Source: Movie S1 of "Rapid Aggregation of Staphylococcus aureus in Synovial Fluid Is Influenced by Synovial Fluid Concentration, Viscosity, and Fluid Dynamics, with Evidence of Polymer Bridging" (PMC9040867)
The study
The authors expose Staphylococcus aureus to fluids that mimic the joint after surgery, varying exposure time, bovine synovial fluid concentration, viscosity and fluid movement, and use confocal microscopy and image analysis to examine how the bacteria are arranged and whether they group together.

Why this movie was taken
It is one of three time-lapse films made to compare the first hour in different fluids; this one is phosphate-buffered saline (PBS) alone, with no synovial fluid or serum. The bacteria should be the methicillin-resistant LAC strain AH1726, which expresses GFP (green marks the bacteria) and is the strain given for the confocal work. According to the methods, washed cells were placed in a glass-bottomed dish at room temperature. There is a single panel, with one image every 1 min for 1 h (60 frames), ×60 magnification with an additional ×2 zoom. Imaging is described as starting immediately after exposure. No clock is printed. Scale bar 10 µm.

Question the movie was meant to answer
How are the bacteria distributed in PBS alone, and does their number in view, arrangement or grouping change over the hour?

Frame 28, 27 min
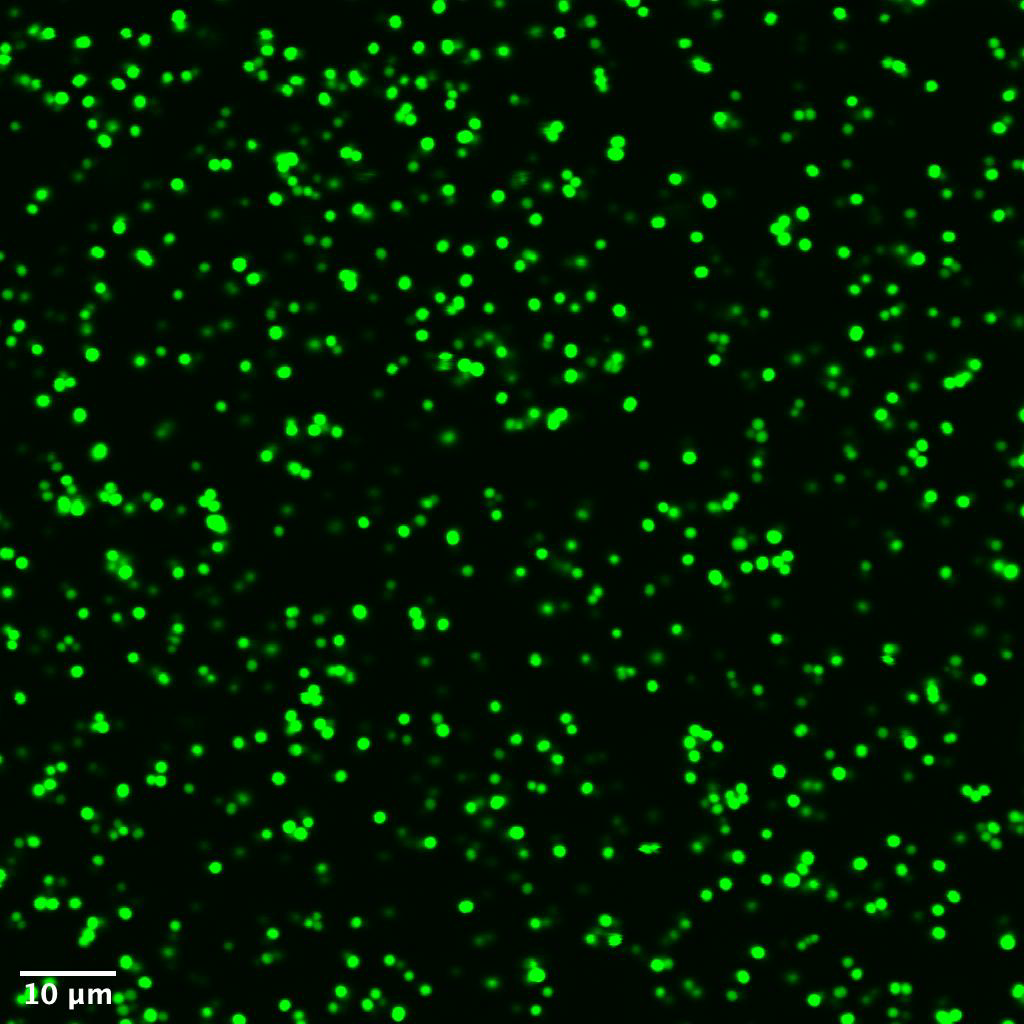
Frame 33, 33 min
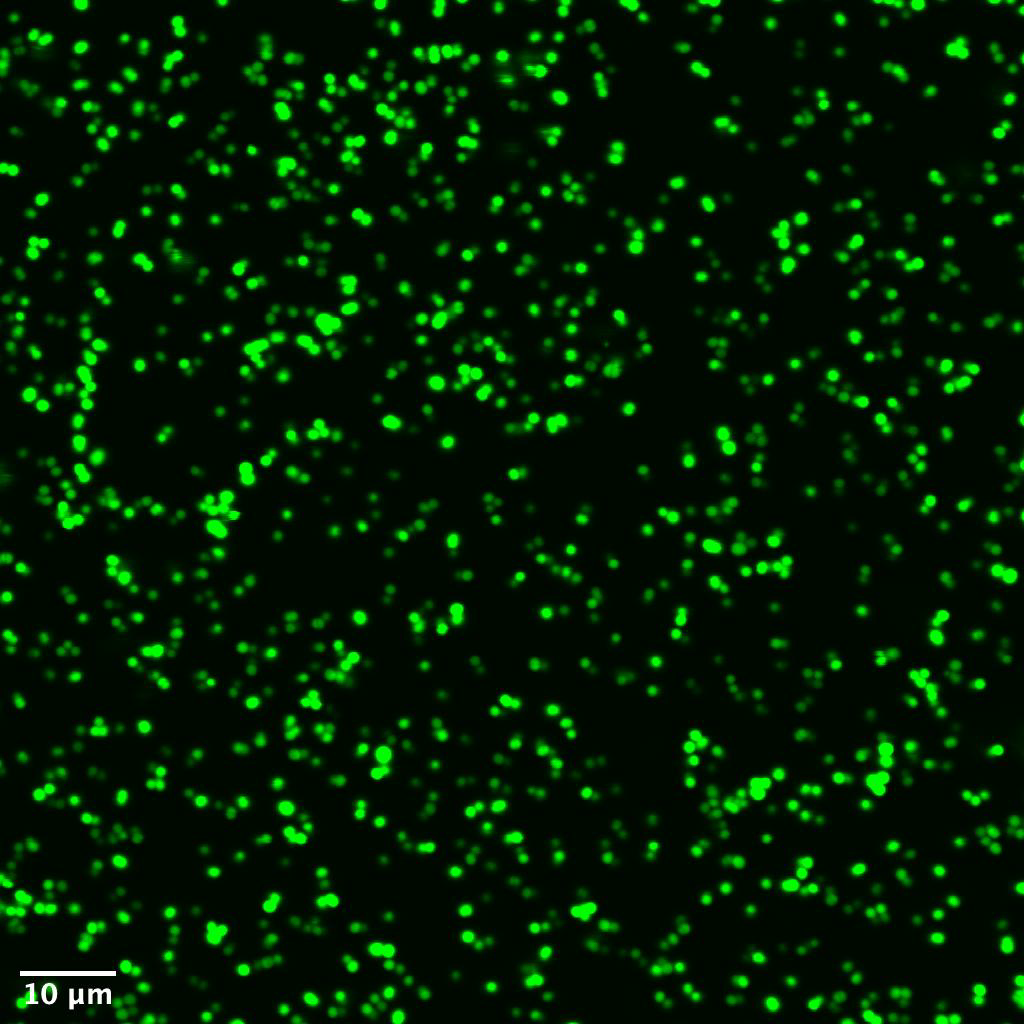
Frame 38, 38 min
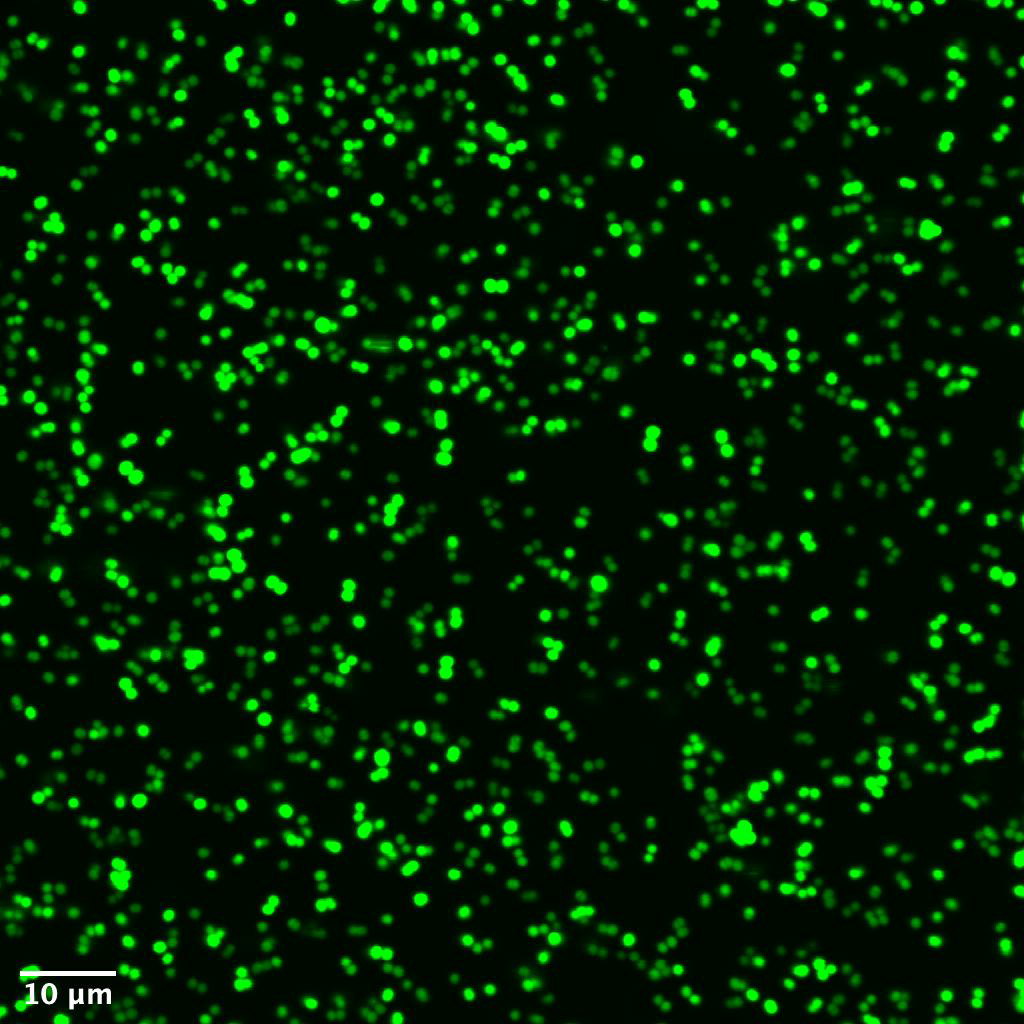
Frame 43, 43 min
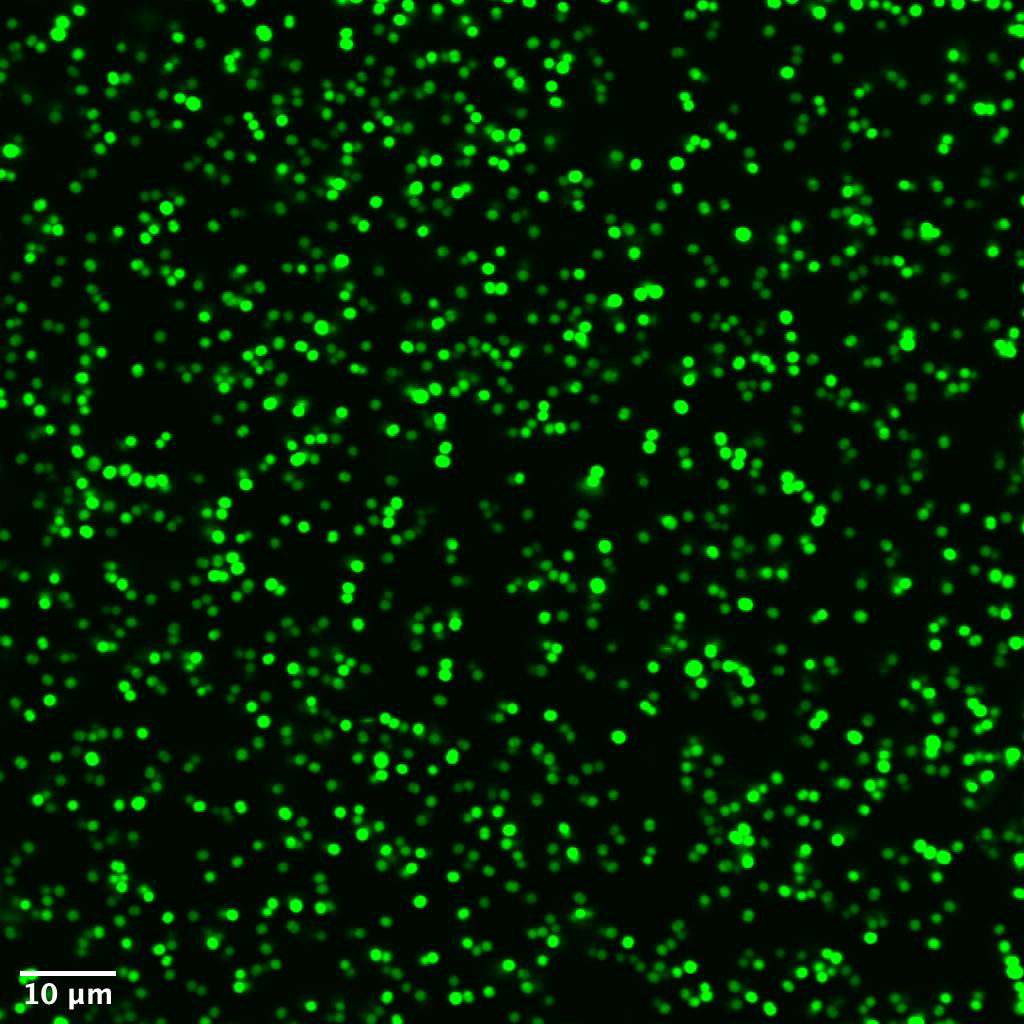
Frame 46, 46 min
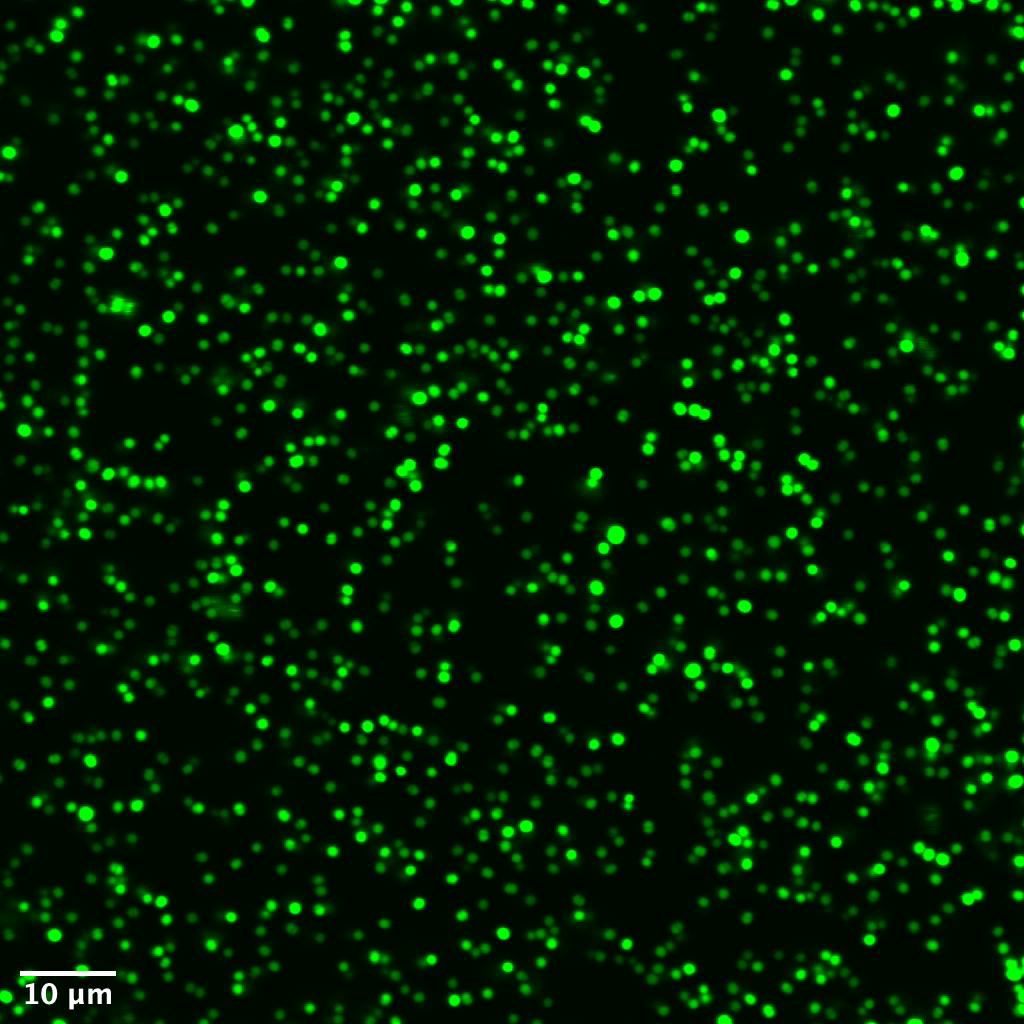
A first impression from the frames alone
Many attached pairs and clumps appear to stand or tilt on the glass instead of lying flat. Seen: at both focus jumps most residents fade while cells appear within about one cell width of them in all directions, and the earlier cells later return to the same places. The compact clump that lands left of centre at 34 min also fades by 43-46 min and is bright again at 47 min. Inference: a large share of attached units have a second cell above the first, and keep that posture for 20 min or more. Gravity and a second contact should both favour lying flat, so the first contact may lock quickly and resist pivoting. A joined pair would then be held stiffly by one small patch of wall. This bears on how staphylococci first grip a surface, and on how much a single plane undercounts grouping. The plane heights were not recorded, so the geometry is inferred.

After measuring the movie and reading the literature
Staphylococcus pairs stay tilted on bare glass
In salt solution, about half of the isolated Staphylococcus aureus spots seen near the glass proved to have a second cell higher up and to one side, and most of these second cells were in the same place about 19 minutes later.

No z-stack exists for this movie and the cause of the posture cannot be tested here. What can be tested is whether cells occupy two levels and keep their places.

Bacteria settle on the glass throughout this hour in PBS, and most stay where they land. The focal plane drifts slowly and is abruptly reset twice, between file frames 27 and 28 and between 46 and 47. The resets act as a crude two-level depth scan.

At each reset most visible cells vanish and others appear beside them: 363 of 414 new cells (88%) at the first, 87% of 583 at the second, lie within about one cell width of an earlier one, against 24% and 36% for random sites. Offsets point equally in all directions, so the picture did not slide. Of isolated spots, 52% of 326 and 52% of 333 were replaced by a neighbour; 97% had stayed put in the minute before. Another 28-31% vanished without a partner and 17-20% stayed, so this is about half, not all.

The hidden cells were still there. Of 363 upper cells, 5% were visible at frame 46 and 82% at 47; 18% were not refound. In 233 refound units the in-plane direction changed by a median of 4.6 degrees, though the matching distance limits how large a change could be seen. The first reader's clump also faded and returned.

Did these units land joined? Same-minute arrival (96% of 230) is not decisive, because blur passes the same threshold. The mirror-site control is better: the second site is clearly brighter in about 124 of 165 landings; about 41 cannot be told from blur. Later stacking may explain some of those.

The observation is confirmed, with a correction: slow fading mixes drift with bleaching, so the sudden exchange of cells is the evidence. The interpretation is partly supported. Tilted, persistent units are well supported; 'locks quickly and resists pivoting' is a hypothesis. Gravity is too weak to lay a pair flat (own estimate, about 0.04 kT). Multi-tether adhesion of S. aureus to glass is known (PMC5491521) and fits, but repulsion of the second cell by the glass is not excluded.

Neither other movie gives a clean replicate: aggregation swamps the measure in synovial fluid, and the serum movie has moving units and no focus jump.

The passages read do not discuss posture or focus, and the figures viewed measure projected area; Figs 2, 4, 5, 7 and 8 were not viewed. Practical point: in this movie one plane misses a cell in about half of isolated units.

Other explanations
1. Lateral or optical shift: against, checks. About 0.01. 
2. Later cells settling on residents: not excluded for the roughly 41 of 165 landings that fail the mirror-site test; against for the rest. About 0.08 as main cause. 
3. Bleaching: real. Residents dim steadily (frame-5 mask 123 > 45 by frame 27, only 52 at 28), so slow fading is not evidence of tilt. It cannot make displaced cells appear and return. 
4. Wobble or slow reorientation: against, 82% of 363 return and azimuth is stable in the 233 refound units. Fast wobble within a minute, and turning in the 18% not refound, are not excluded. 
5. No locking patch: a second cell may simply be repelled by the glass, with negligible gravity. Not excluded, about 0.35 to 0.4. One loose bond should allow free turning, which the refound units do not show. 
6. Selection: bleaching and thresholds may undercount flat units. Only 19 and 22 isolated two-spot units lay in one plane, beside 326 and 333 isolated single spots. Of the flat units, a member kept its place in 7 of 19 and 8 of 22, so the jump does not remove every flat unit. The fraction tilted is uncertain.

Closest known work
Nearest opened: PMC5491521 (passages). S. aureus and other cocci on glass adhere through multiple tethers that detach and re-attach, with vibration amplitudes of about 17-25 nm for S. aureus. Same: a multi-bond contact holds a cell in place. Different: the passages read do not treat joined units, tilt or pivoting. What is left as new: the measured two-level posture of joined units and its persistence for about 19-22 min. 
PMC13028879 (opened, passages): Brownian vibrations of S. aureus and others on glass; no pair posture in the passages read. 
PMC10586460 (opened, passages): polymer dumbbells at a fluid interface with a large rotational barrier; physical analogue only, and horizontal was preferred. 
Titles and openings only: PMC7710740 (plasma lowers S. aureus adhesion force on catheters), PMC8584566 (wall proteins and teichoic acid in adhesion). 
Ten searches of titles and abstracts returned no tilted coccal pairs; that is a limited search.

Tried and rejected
Lateral or regional shift. Later stacking as the main cause (not excluded for about a quarter of landings). Same-minute arrival as proof of joined landing: set aside because blur passes the same threshold. Movie S2 as a replicate: measure does not discriminate. Movie S3 as evidence that serum removes locking: dropped, one movie, no focus jump, some aggregates fixed. Upper/lower jitter comparison gave no value for lower cells. Flat-pair spacing from a check is biased by the distance window. Particle-area check in a check was cut off; nothing rests on it. Not runnable here: z-stack, mutants, salt series, sub-minute imaging.

